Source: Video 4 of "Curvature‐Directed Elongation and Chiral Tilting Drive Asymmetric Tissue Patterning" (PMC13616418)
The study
The authors grow cells on fibronectin-coated PDMS with hemicylindrical surfaces, convex or concave (radius of curvature about 150 µm), separated by flat strips about 300 µm wide. They ask how surface curvature and the cells' intrinsic handedness (chirality) relate to cell orientation and movement.

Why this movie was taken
It follows single nuclei of C2C12 mouse myoblasts, with no drug treatment mentioned, on a concave surface; a companion movie shows a convex one. Nuclei (white) are stained with the DNA dye Hoechst 33342; cell bodies are not visible. Small circles mark detected nuclei (the legend calls them yellow, but they look red in the frames). Coloured lines are computed trajectories; no meaning is given for individual colours. Single panel, one image every 20 min; the printed clock gives hours after seeding, from 3 h to 19 h. No scale bar is visible. The long axis of the cylinder is probably vertical, as in the paper's image analysis, but this is not labelled.

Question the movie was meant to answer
How do cells move on a concave surface over time, and do their movements have any preferred direction?

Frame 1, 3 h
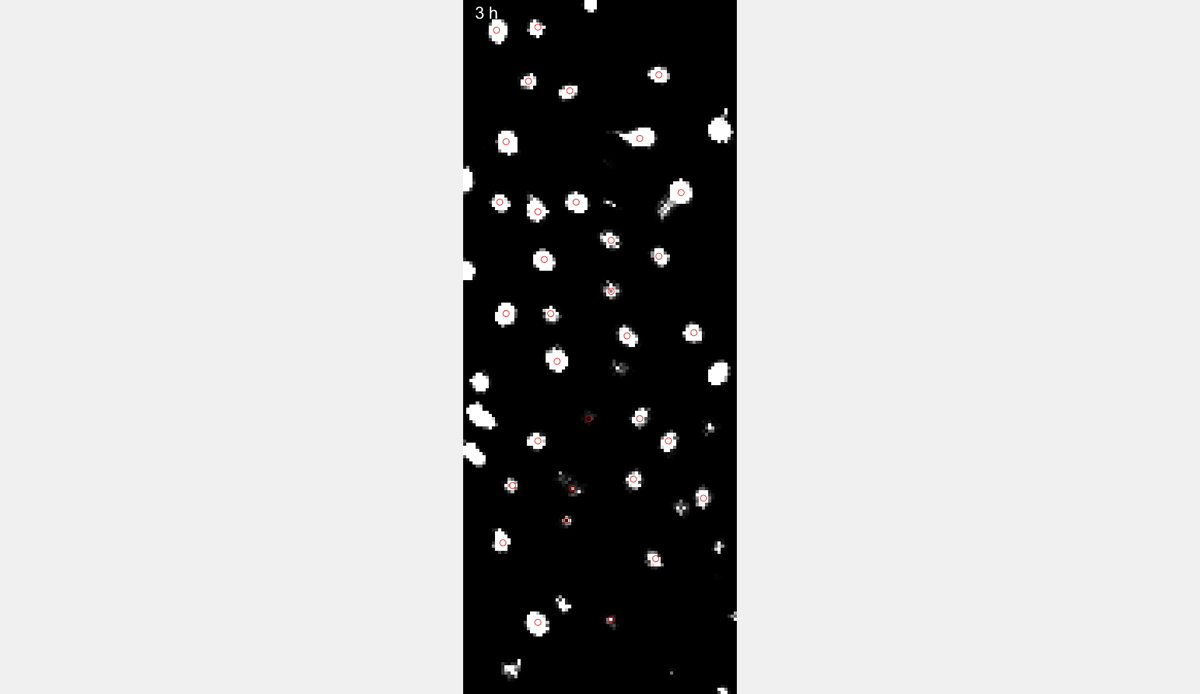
C2C12 myoblasts, precursors of skeletal muscle that can later fuse into multinucleated myotubes, have settled in a fibronectin-coated trough. They grip fibronectin through integrins, push out actin-driven protrusions and pull with actomyosin, which also drags the nucleus along, so each Hoechst-stained nucleus reports roughly where its unseen cell body goes. In stem cells in concave pits, the contractile body lifts off and hangs between peripheral adhesions (PMC5323878), and airway smooth muscle cells align across the axis of a concave cylinder (PMC8505749). C2C12 cells also carry a handedness: on flat rectangles they tilt slightly clockwise from the long axis (PMC12677580). The movie asks whether either bias appears here.

At 3 h a few dozen nuclei lie apart, typically a little over two nuclear diameters from the nearest neighbour. That spacing need not mean isolated cells: in the companion phase-contrast movie of a concave strip, cells at this hour have already spread, many are elongated and many touch. Most nuclei here are compact and nearly round, so at this coarse resolution they give no body axis. Faint nuclei, several along the middle of the trough, may lie out of focus on the curved floor or hold less dye; the tails on two nuclei could be debris or smeared dye. No tracks exist yet, so direction remains unknown.

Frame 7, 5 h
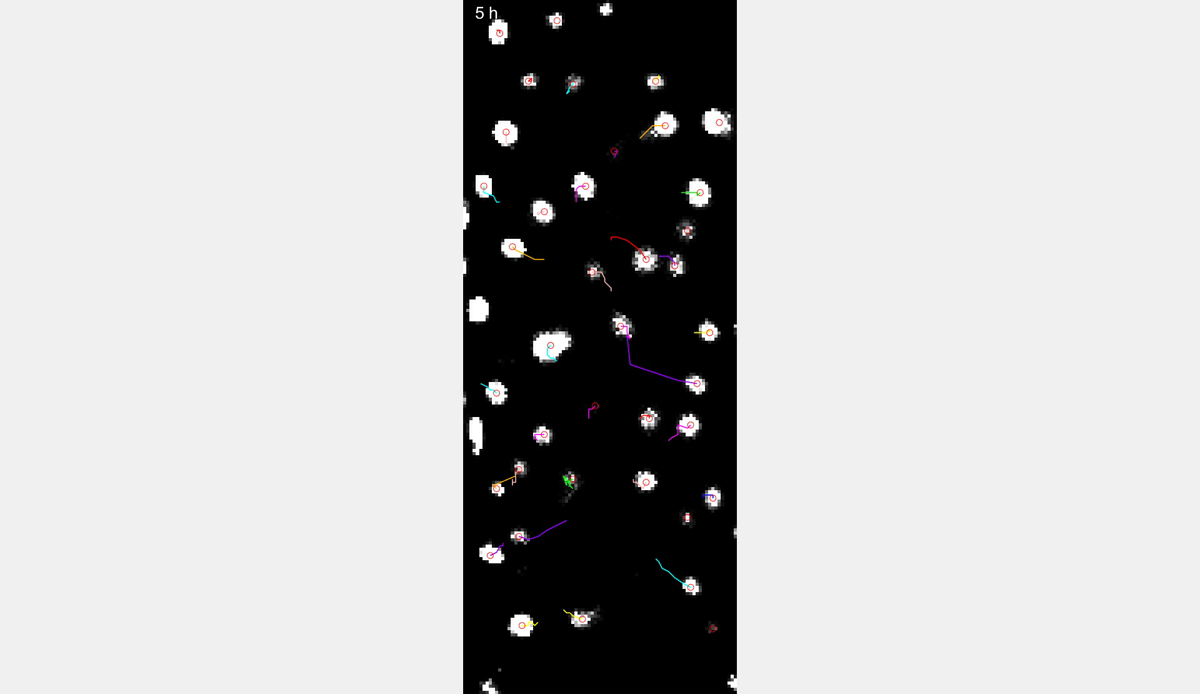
The myoblasts have begun to crawl, and early movement runs rather more across the trough than along its presumed long axis (19 of 30 clearly moving nuclei). Outward movement is clear only in the right half, where 11 of 14 such nuclei head for the wall; in the left half 9 of 16 do, close to an even split. Some neighbours near the middle still leave for opposite sides, and other nuclei stay put, so simple stage drift cannot explain the pattern. Contact repulsion or curvature-biased polarity could drive the dispersal, assuming the trough's floor lies at mid-field; nuclei alone cannot distinguish them. Tracks tilt both ways and some cells barely move, so no consistent handedness is evident yet.

One faint midline nucleus brightens as it travels to the right, fitting the earlier idea that focus partly sets brightness. The long, bent track ending on it wrongly links it to a neighbour that stayed near the middle. Two left-of-centre nuclei converge into one large spot, showing overlap or close contact rather than proven fusion. One earlier "tail" separates as a distinct faint object, probably another nucleus.

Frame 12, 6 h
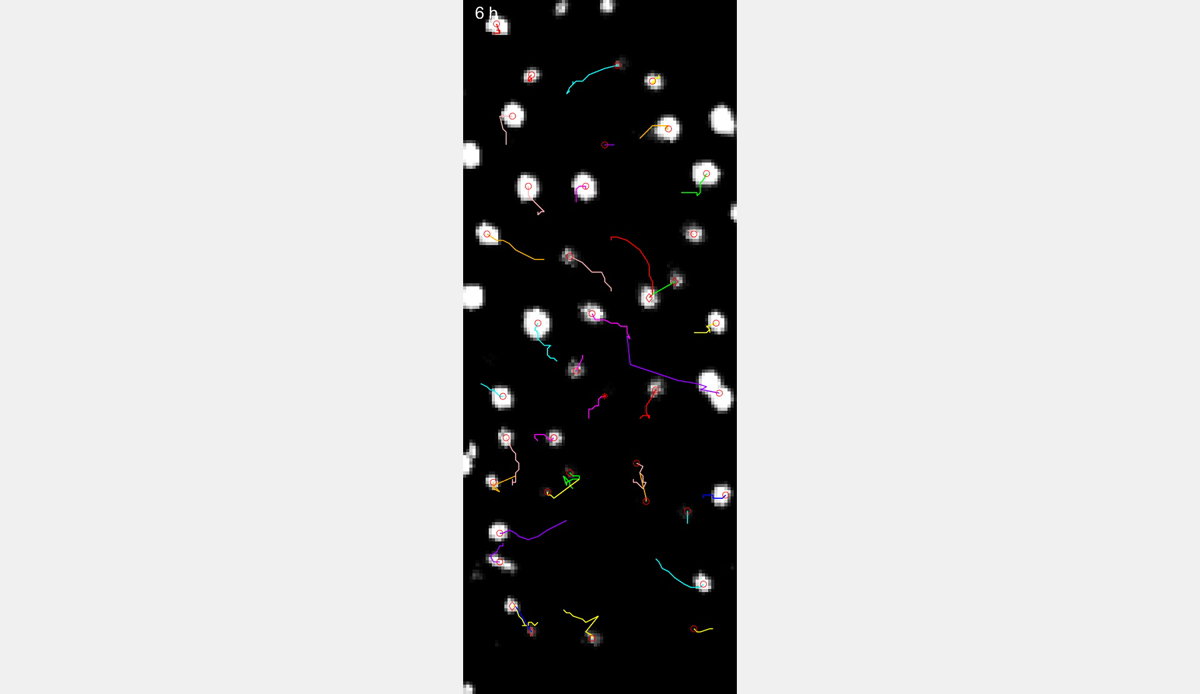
The myoblasts keep migrating outward in both halves (roughly six in ten clear steps), but many now also turn along the trough, so the mainly crosswise start is loosening. Left-half cells mostly veer outward and toward the same end of the trough. Right-half paths have no common tilt: several bend toward that end, one right-of-centre nucleus curves the opposite way and some barely move, which argues against pure stage drift. Curvature-guided stress fibres could promote the turning, but so could random repolarisation; a handedness shared by both halves is not evident.

Proliferation is already under way. Near the bottom of the left half, a bright nucleus rounds up, becomes bilobed within 20 minutes and yields a brighter and a dimmer nucleus that part obliquely, probably a division. In the lower right half, another compact nucleus narrows, dims and gives way to two faint spots along the trough; this may be division, though fragmentation or defocus could look similar. No chromosome plate is caught in either.

The large left-of-centre spot separates into a bright and a dim nucleus, so it was a passing overlap rather than fusion. On the right wall, two nuclei meet and then pivot around each other, probably cells in contact.

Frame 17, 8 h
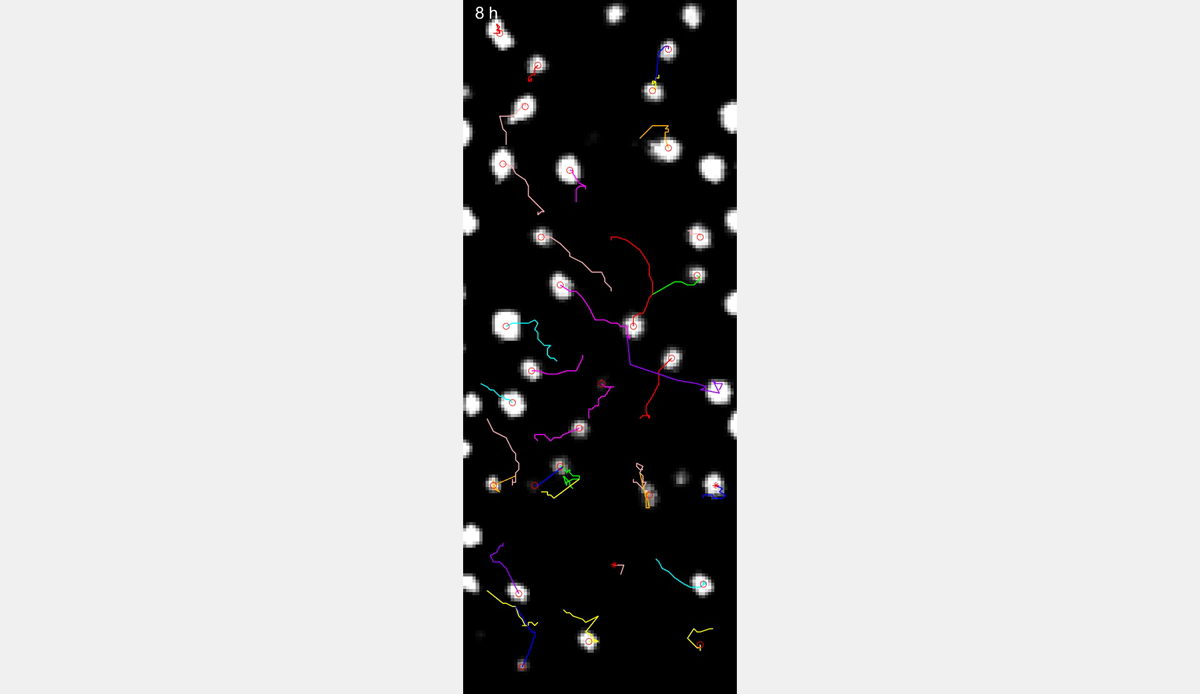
The myoblasts are splitting into persistent travellers and cells that pause or turn. Four or five left-half neighbours extend nearly parallel paths obliquely up the presumed wall, toward the same trough end as before, probably reflecting stable front-rear polarity. Nearby cells turn back toward mid-field, so the outward bias is not universal. On the right, one cell climbs obliquely outward, another curves back to the midline and a lower one stalls. Tilts remain mixed, so no shared handedness is evident.

The pivoting right-wall pair separates: one cell leaves outward while its partner lingers, consistent with transient contact.

Several dim nuclei brighten as they move outward, but others brighten at or near the midline, so cross-trough position alone does not set brightness; height above the floor or dye content may contribute.

The two probable bottom-left sisters persist as separate nuclei, which strengthens that division. The suspected division in the lower right half looks less secure, because only one diffuse nucleus reappears there, not two clear daughters.

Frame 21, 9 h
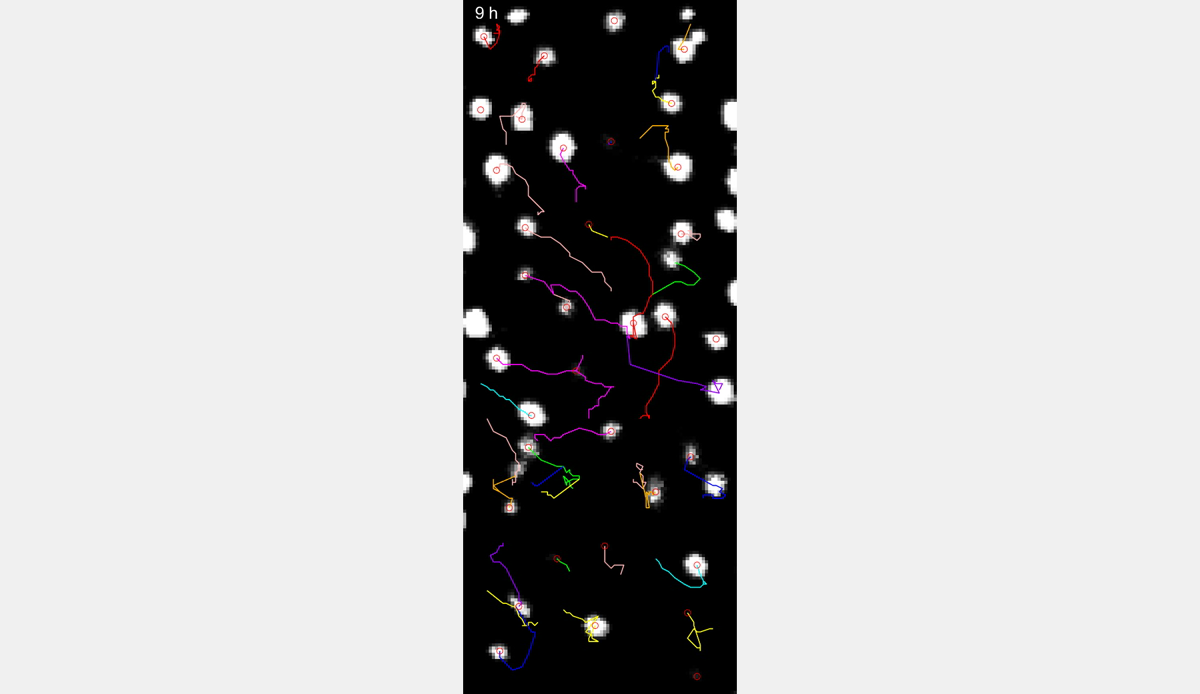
A left-half myoblast, one of the persistent outward travellers, now appears to divide: its single bright nucleus gives way within one 20-min step to two smaller, dimmer nuclei that then separate. Like the bottom-left split, and unlike the doubtful lower-right one, this reads firmly as division, although no chromosome plate is resolved. It supports the view that cells are still cycling rather than withdrawing to differentiate. The daughters part obliquely, roughly along the mother's path. The outer one moves farther up the presumed wall while its sister stays closer to the split.

Elsewhere the outward bias weakens. Two left-half neighbours still move outward, but two others travel back toward mid-field, and two right-half cells also turn inward. One near-midline cell advances along the trough and ends beside another that nearly stalls, so nuclear proximity again need not mean fusion. With turns differing in both halves, repolarisation or contacts could be loosening the initial dispersal; no common handedness is evident.

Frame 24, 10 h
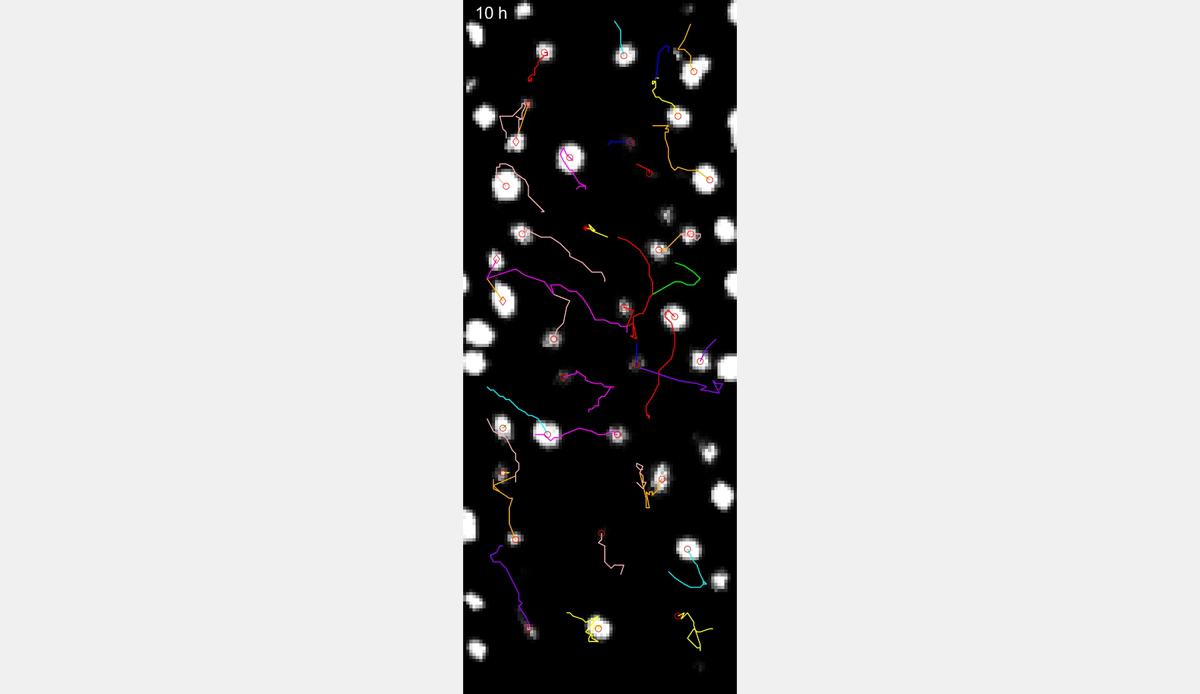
Migration turns onto a common slant in both halves for the first time. About two thirds of clear steps (57 of 84) lie along one diagonal, and its axis is nearly the same on the two sides of the midline, about 25° off the presumed long axis. In the upper third the flow is largely one-way, with 27 of 32 steps toward the end opposite the earlier trend, while lower cells go both ways, so drift is an insufficient explanation. A shared tilt, unlike mirrored dispersal, is what intrinsic chirality would predict, but one hour could also reflect chance or neighbour alignment. The outer daughter's track jumps to a bright incoming cell, so that spike is not migration.

The population is also still cycling. A bright near-midline nucleus, the staller of the last note, gives way to two smaller, dimmer nuclei that separate along the presumed trough axis, probably another division, although overlapping nuclei could part similarly. Two more single spots, in the upper left and on the upper right wall, resolve into pairs; unequal brightness keeps division and overlap both possible. On the lower right wall, by contrast, a second nucleus enters from beyond the outer edge and stops beside its neighbour, so that pair is not a division. The earlier probable daughters persist separately, strengthening that reading.

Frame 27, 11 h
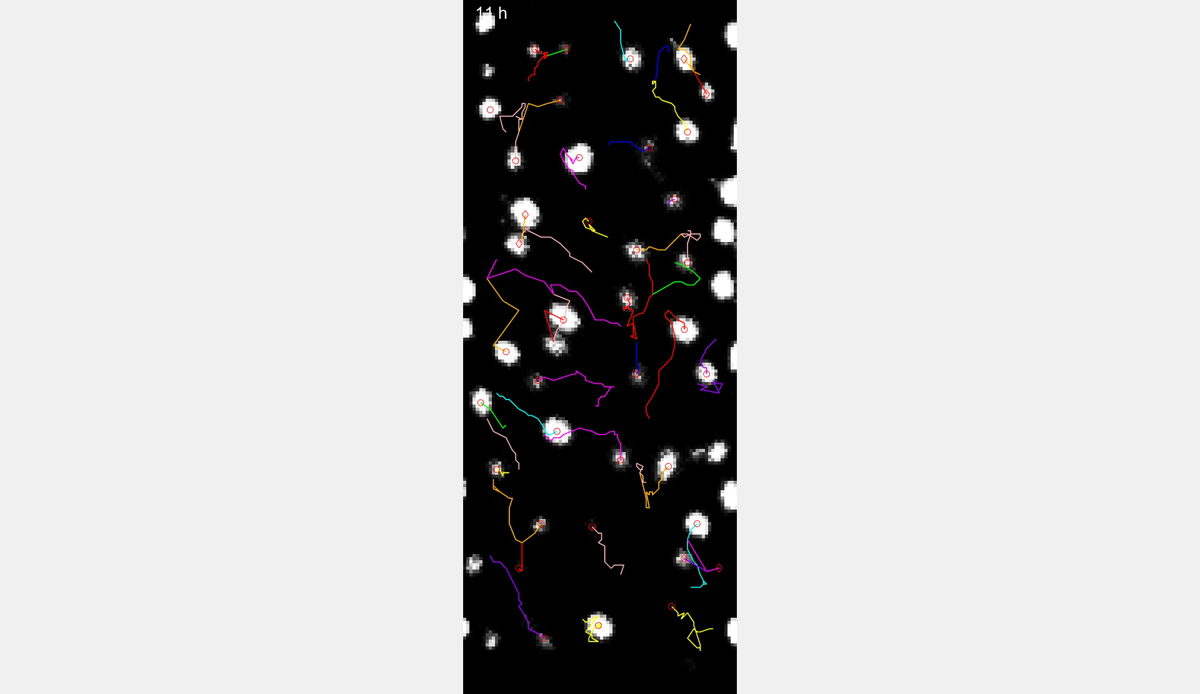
The myoblasts keep splitting and repolarising, so cells are being added as the early dispersal fades. In the upper left, a single nucleus becomes two small, similar nuclei within about 40 minutes, and they then move apart across the trough. This is probably another division, although no chromosome plate is resolved. The near-midline sisters from the last note, by contrast, continue parting along the trough, so these splits do not show curvature imposing one division axis. The upper-left and upper right-wall pairs that had just resolved also move apart, favouring division without proving it. In the upper right, a bilobed spot separates into unequal nuclei, where overlap remains plausible.

A bright left-wall cell crawls steadily inward to a dim neighbour, and the large cell above it also turns inward to meet another, so encounters are increasing. The track that leaves the first cell jumps to a different wall cell. Others still move outward, and several upper cells continue along the trough. The slant shared an hour ago dissolves into mixed paths, so any common bias is weak or easily overridden.

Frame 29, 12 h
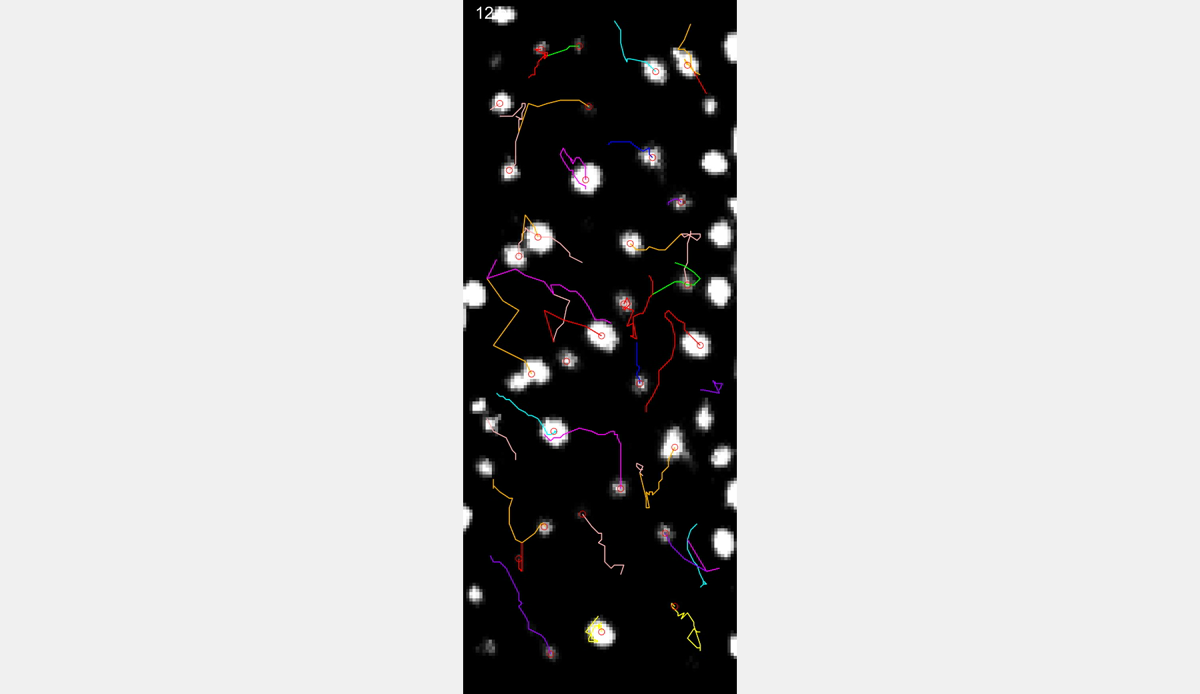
Many of the brighter myoblasts again share an oblique heading, the tilt glimpsed at 10 h. In the upper and middle trough, several left-half cells crawl inward and several right-half cells crawl outward, toward the same side and the same trough end; over half of clear steps (34 of 61) take this heading and only 8 the reverse. Two lower right-wall cells move oppositely along a similar diagonal. Other nuclei barely move and a few cross this diagonal, which argues against pure stage drift. Intrinsic chirality could produce such a tilt, but so could local crowding, and one short interval cannot separate them.

The recent encounters prove transient. The large left-half cell leaves its dim neighbour and heads for the midline. Below it, a bright inward-moving nucleus and its dim neighbour slide past each other, the dim one brightening as it moves outward. Neither pair fuses. The touching pair above stays together while turning.

On the left wall, an elongated nucleus rounds up, then gives way to two smaller, unequal nuclei, probably another division.

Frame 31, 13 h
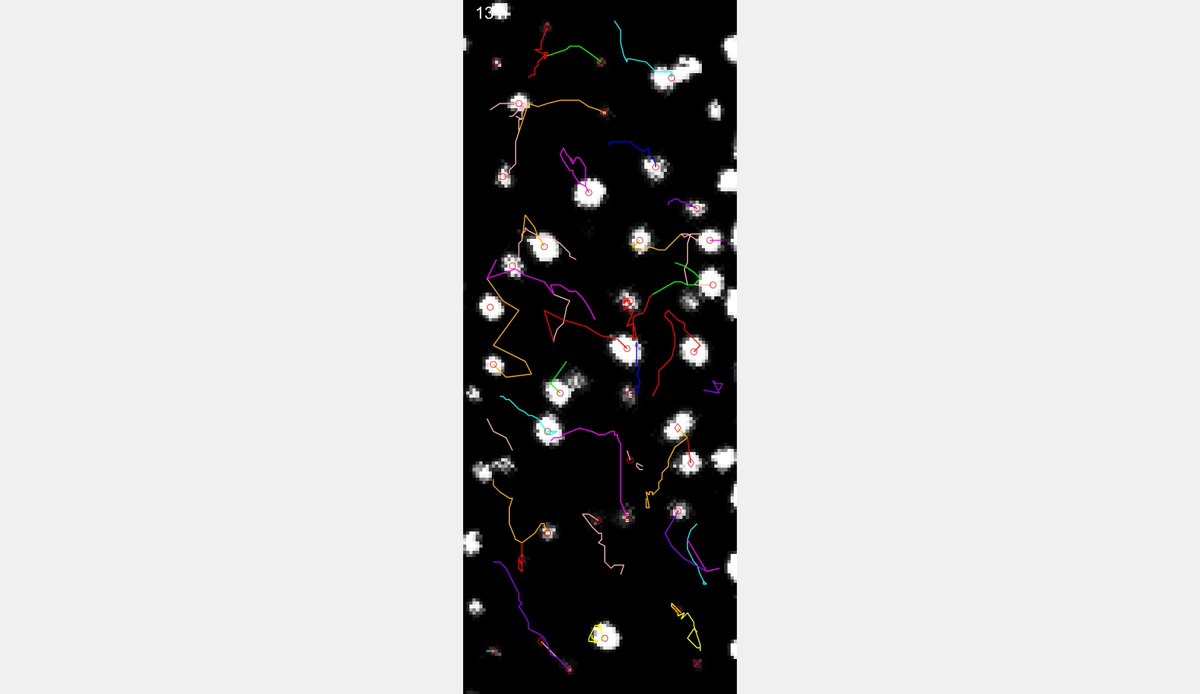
The shared oblique heading has now lasted about 80 minutes, making a brief coincidence less likely. Across the upper and middle trough, left-half myoblasts crawl inward and several right-half cells outward, toward the same side and trough end as before (29 of 55 clear steps, against 6 in reverse). A consistent tilt relative to the trough could arise if an intrinsically chiral actin cytoskeleton skewed polarity off the curvature-guided axis, but neighbour crowding remains possible. A few nuclei stay almost still and others move against the trend, including two on the lower right wall moving toward the opposite trough end, so stage drift alone does not explain it.

Contacts keep forming and dissolving. The two left-half nuclei that slid past each other now part in opposite directions; the hooked track has switched between them. On the right wall, one nucleus slips past another, so the resulting pair is not a division. Two upper-right nuclei now touch, without evidence of fusion. No convincing new division appears.

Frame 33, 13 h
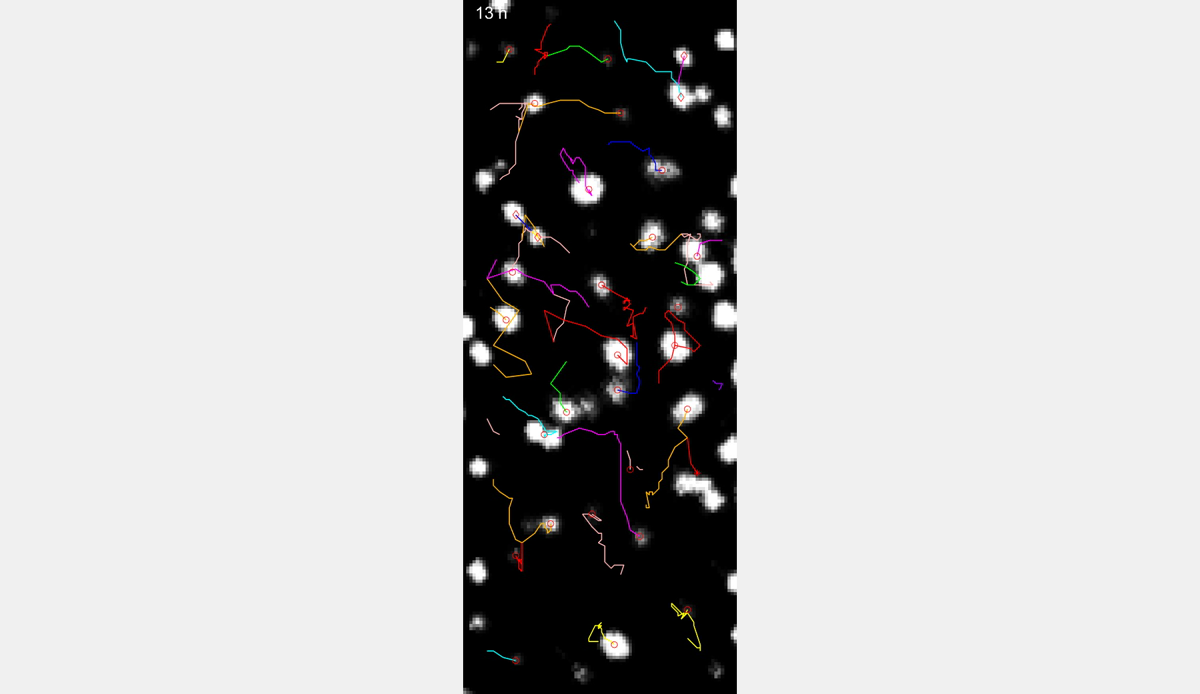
Proliferation resumes within the moving population. In the upper left half, a large bright nucleus becomes two smaller, similar nuclei within 20 minutes, and they lie apart along an oblique line, probably another division although no chromosome plate is resolved. Lower in the left half, a bright nucleus becomes a touching pair side by side across the trough; division is likely, but overlap remains possible.

The shared oblique heading persists only in part. Several left-half myoblasts and one upper-right cell still advance toward the same side and trough end, but two right-wall cells turn inward and a near-midline cell moves the opposite way along the diagonal. Crowding or repolarisation may be overriding any chiral bias locally.

Near the midline, a bright and a dim nucleus merge briefly, then part, so this was contact or overlap rather than fusion. The upper-right cluster also opens up, while lower right-wall cells converge into a new one.

